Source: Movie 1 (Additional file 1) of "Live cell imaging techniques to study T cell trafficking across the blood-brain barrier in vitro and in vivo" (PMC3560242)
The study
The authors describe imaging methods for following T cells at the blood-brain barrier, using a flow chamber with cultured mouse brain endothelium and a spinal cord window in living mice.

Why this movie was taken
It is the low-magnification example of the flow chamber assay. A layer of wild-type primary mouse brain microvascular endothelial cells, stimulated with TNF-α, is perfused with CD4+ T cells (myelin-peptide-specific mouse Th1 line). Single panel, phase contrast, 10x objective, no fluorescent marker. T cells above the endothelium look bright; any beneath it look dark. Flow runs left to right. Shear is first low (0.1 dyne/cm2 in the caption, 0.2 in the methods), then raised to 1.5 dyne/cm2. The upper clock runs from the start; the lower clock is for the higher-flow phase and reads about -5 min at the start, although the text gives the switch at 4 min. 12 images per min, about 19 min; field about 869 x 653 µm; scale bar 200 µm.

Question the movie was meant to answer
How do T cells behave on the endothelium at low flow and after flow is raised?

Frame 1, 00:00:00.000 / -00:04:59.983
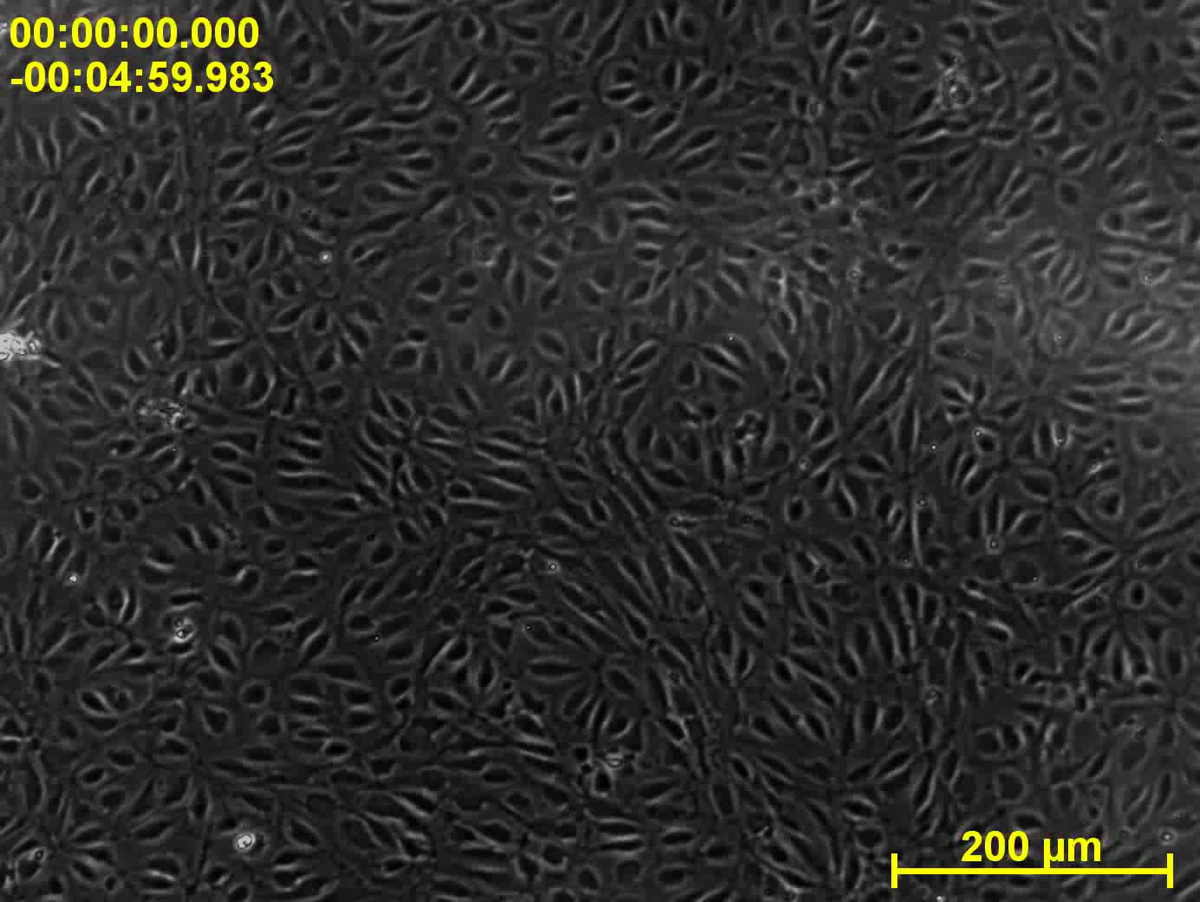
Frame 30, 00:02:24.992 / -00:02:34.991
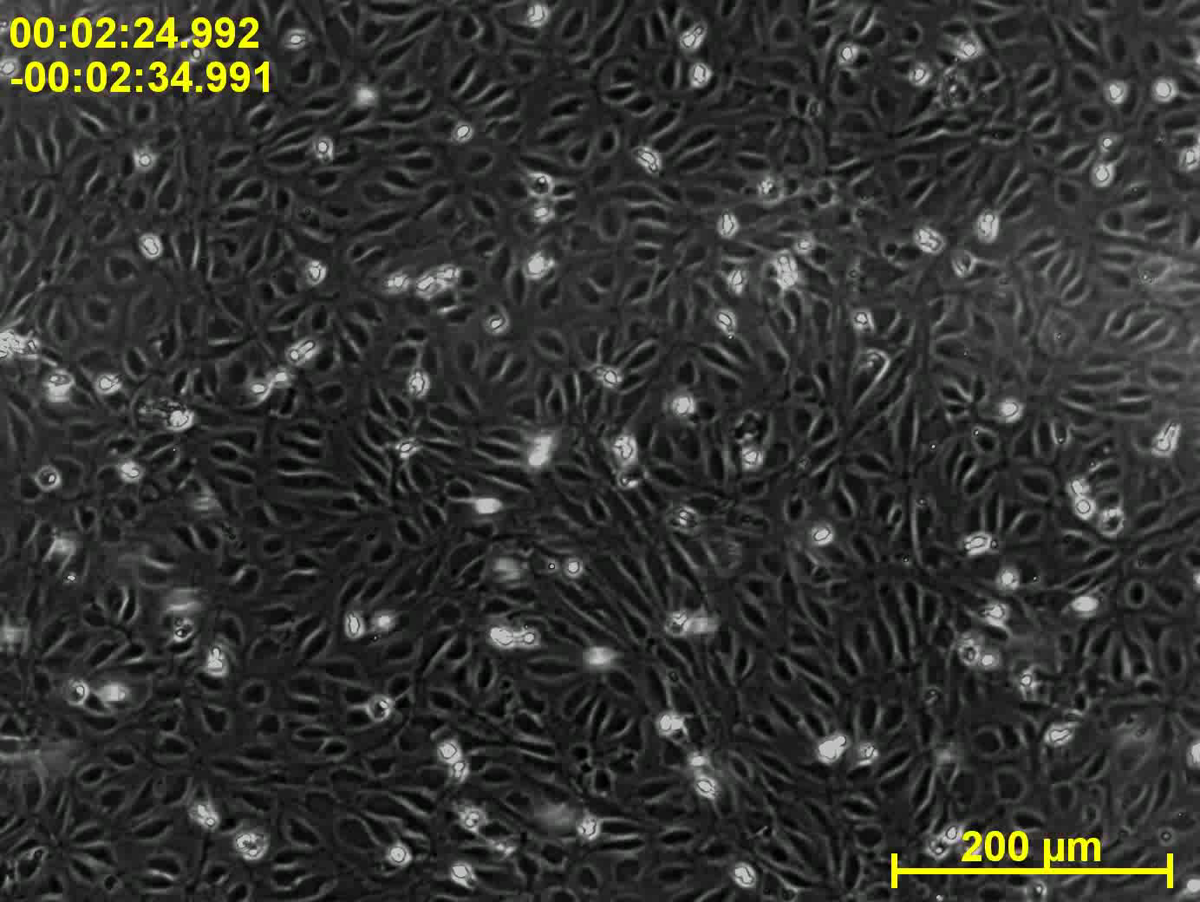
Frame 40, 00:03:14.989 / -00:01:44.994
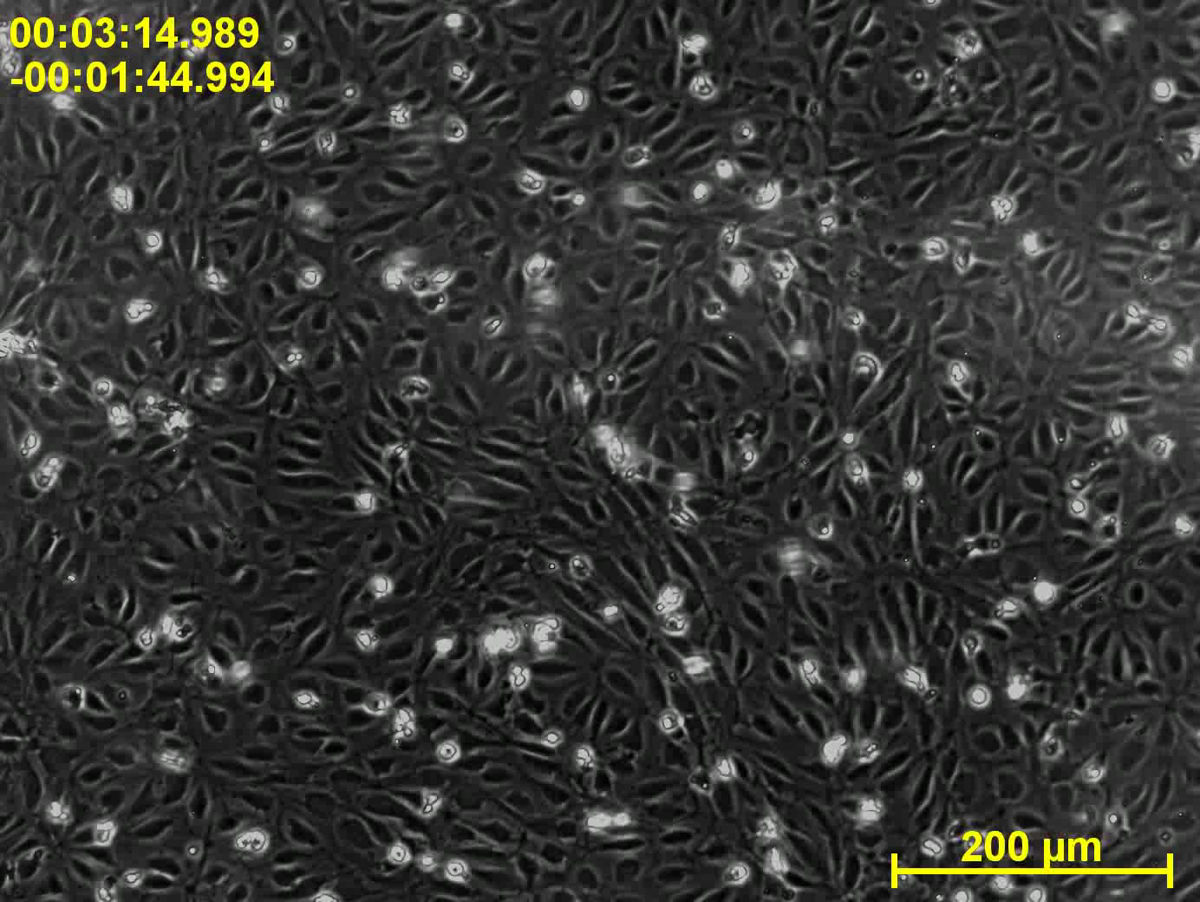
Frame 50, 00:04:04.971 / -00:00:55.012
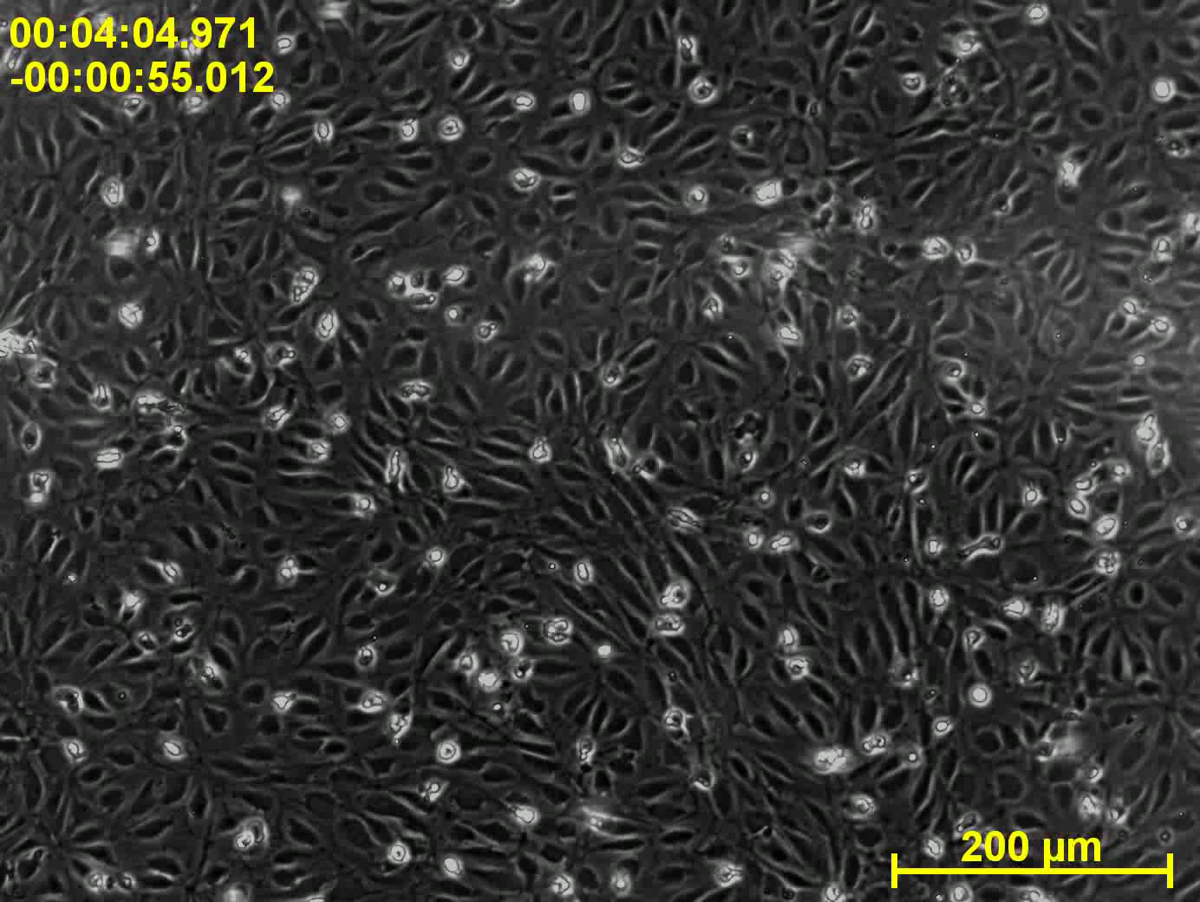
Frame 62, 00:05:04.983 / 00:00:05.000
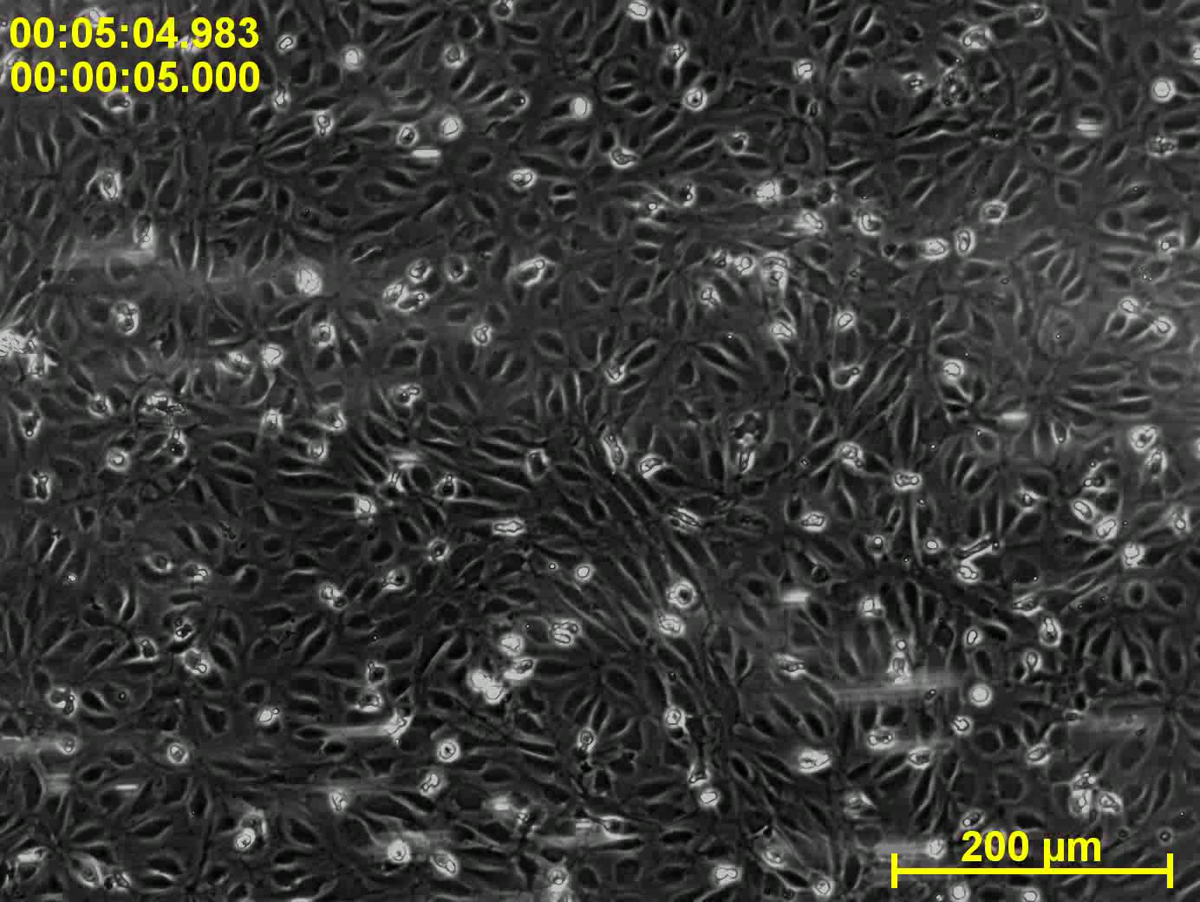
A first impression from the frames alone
A dark, lobed body that resembles the later 'crossed T cells' exists before perfusion, gains a docked T cell early, and becomes larger. Seen: in frame 1, before any T cell arrives, a dark granular body sits in the otherwise even sheet. A bright T cell rests against it by about frame 26 and some bright cell stays beside it through the low-shear phase and the wave. From about frame 117 the dark area is clearly larger and more lobed, and it stays so to the end. Inference: two readings matter. The dark-body signature may not be specific for a T cell beneath the layer, because a dying endothelial cell or debris can look the same. Alternatively, a pre-existing irregularity of the sheet attracts T cells and serves as an early exit site. The earlier notes treat dark bodies as appearing only after T cells do.

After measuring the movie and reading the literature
Fixed dark blemish mistaken for a growing body
A dark irregular spot was already in the brain-endothelium sheet before the T cells settled and did not grow: in this one case a T cell landed about 20 µm away, turned dark there as if slipping under the sheet, and then pushed past the spot, which made the dark patch look larger.

No label, death dye, junction marker or z-information exists, so what lies above or below the layer, and what the body is, are inferred from phase contrast. The account concerns one site in one movie.

The first reader was right that a dark, lobed body about 20-25 µm across sits in the endothelial sheet at x=748, y=430 before T cells settle near it. Bright cells beside it at frames 13 and 26 are only passing. One lasting T cell is there from frame 29, about 20 µm from the body's centre, and stays through low flow and the wave. Over frames 103-124 it shrinks to a bright knob and vanishes while a flattened dark lobe spreads from its footprint, which by the source paper's criterion is a T cell going beneath the layer. The dark cell then moves to the body, deforms along its left edge and ends at its upper left.

The body did not enlarge. Of 219 early dark pixels, 213 remained at frame 156 and 191 at frame 227, dipping to 163 while the dark cell lay against it. Its core stayed within one pixel, r=0.86 or better. Against this, a plain threshold in the body's box does rise and whole-body correlation falls late; I attribute both to the dark cell entering the box. New dark area rose from 3 to 544 µm2, starting beside the docked cell; a second dark cell adds to it late.

Of the reader's two interpretations, the first, that a dark patch alone is not specific for a crossed T cell, is supported by this one body. Movie 3 offers a weaker parallel: a dark spot obscured by dark T cells is later seen again, but shifted 2-3 µm and altered, r=0.70. The caveat is known: UFMTrack, on the same assay, found single frames inadequate and had to filter debris.

The second, that such bodies attract T cells or are exit sites, is not supported. At 11 hand-picked bodies, low-flow occupancy within 18 µm was 0.31 against 0.23 at random sites, p=0.21. An earlier version including one intrinsically bright body gave p=0.07. Differences lean towards the bodies, and crossing could not be tested because my dark-cell detectors failed their check, so modest enrichment remains open.

Squeezing past the body resembles reported subendothelial crawling, seen here in one cell. Figures 1 and 2 show the chamber and bar charts, with no such bodies. The result is ordinary.

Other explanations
1. The body is a dying endothelial cell that enlarges. Against: core stays matched; new dark area starts beside the docked cell and moves. For: threshold dark area in its box rises. A dying cell that does not enlarge is not excluded. Likelihood 0.05. 
2. The body attracts T cells or is an exit site. For: one docked cell; first detector version gave p=0.07 at 25 px before one intrinsically bright body was removed. Against: with 11 hand-picked bodies, low-flow occupancy within 25 px (18 µm) 0.31 vs 0.23 random, p=0.21; within 35 px 0.47 vs 0.42, p=0.32; more than half-time occupancy 3 of 11 bodies vs 20% of random sites at 25 px. Darkening began at the T cell's footprint, about 18-20 µm from the body centre. Enrichment of crossing itself was not tested: no field-wide dark-cell detector passed its check. All differences lean slightly towards bodies, so modest enrichment remains open. Likelihood 0.1. 
3. The body is a live T cell that crossed before recording. Against: static for 19 min while the dark cell beside it moves. Likelihood 0.03; a dead leukocyte is not excluded. 
4. Drift, focus or display artefact. Against: at most 1.3 px drift and a stable neighbourhood. Likelihood 0.02. 
5. (Compatible with the main explanation) the body is a subendothelial obstacle that the dark cell deforms around, frames 146-207. 1 cell; passing over it or merely alongside it is not excluded. About 0.35.

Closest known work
Nearest: PMC11999694 (opened in passages; UFMTrack). Same assay; diapedesis recognised by bright-to-dark change; the single-frame model reached only 54% AP for the transmigrated part, time series improved it, and debris misclassified as T cells needed its own classifier. Left over here: only the single example of a pre-existing dark body abutted by a dark T cell. 
PMC8121105 (opened in passages): same endothelium; crossing at bicellular and tricellular junctions judged with VE-cadherin-GFP; no pre-existing bodies in passages read. 
PMC5810271 (opened in passages): T cells crawl under endothelium, flattened, through gaps between focal adhesions. PMC8167051 (opened in passages): neutrophils deform around focal adhesions as obstacles. Both resemble the squeezing; the structure differs or is unknown here. 
PMC9827561 (opened in passages): neutrophil hotspots shown against random spots and tied to ICAM-1; the attraction reading would be a relative but is not supported here. 
PMC8437435, PMC11294460 (search hits only).

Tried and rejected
Plain dark threshold: its frame-to-frame values jump with compression (198 in frame 1, 102 in frame 7, 247 in frame 25); replaced by change against frames 20-25, but its late rise is reported. 
Three field-wide detectors for crossed dark cells outlined ordinary nuclei or missed visible crossed cells, so crossing enrichment was not tested. 
First bright-cell detector overcounted (about 200-250 per frame); the stricter one (157 at frame 58, 3 false hits in frame 3) was used. Removing the intrinsically bright body at (182,630) changed p from 0.07 to 0.21 at 25 px. 
Shuffled montage of 12 bodies and 24 random sites was not truly blind and is not used. 
Template tracking of the dark cell failed beyond about 10 frames. 
My first wording that the Movie 3 spot simply reappears was too strong and is narrowed after measurement.

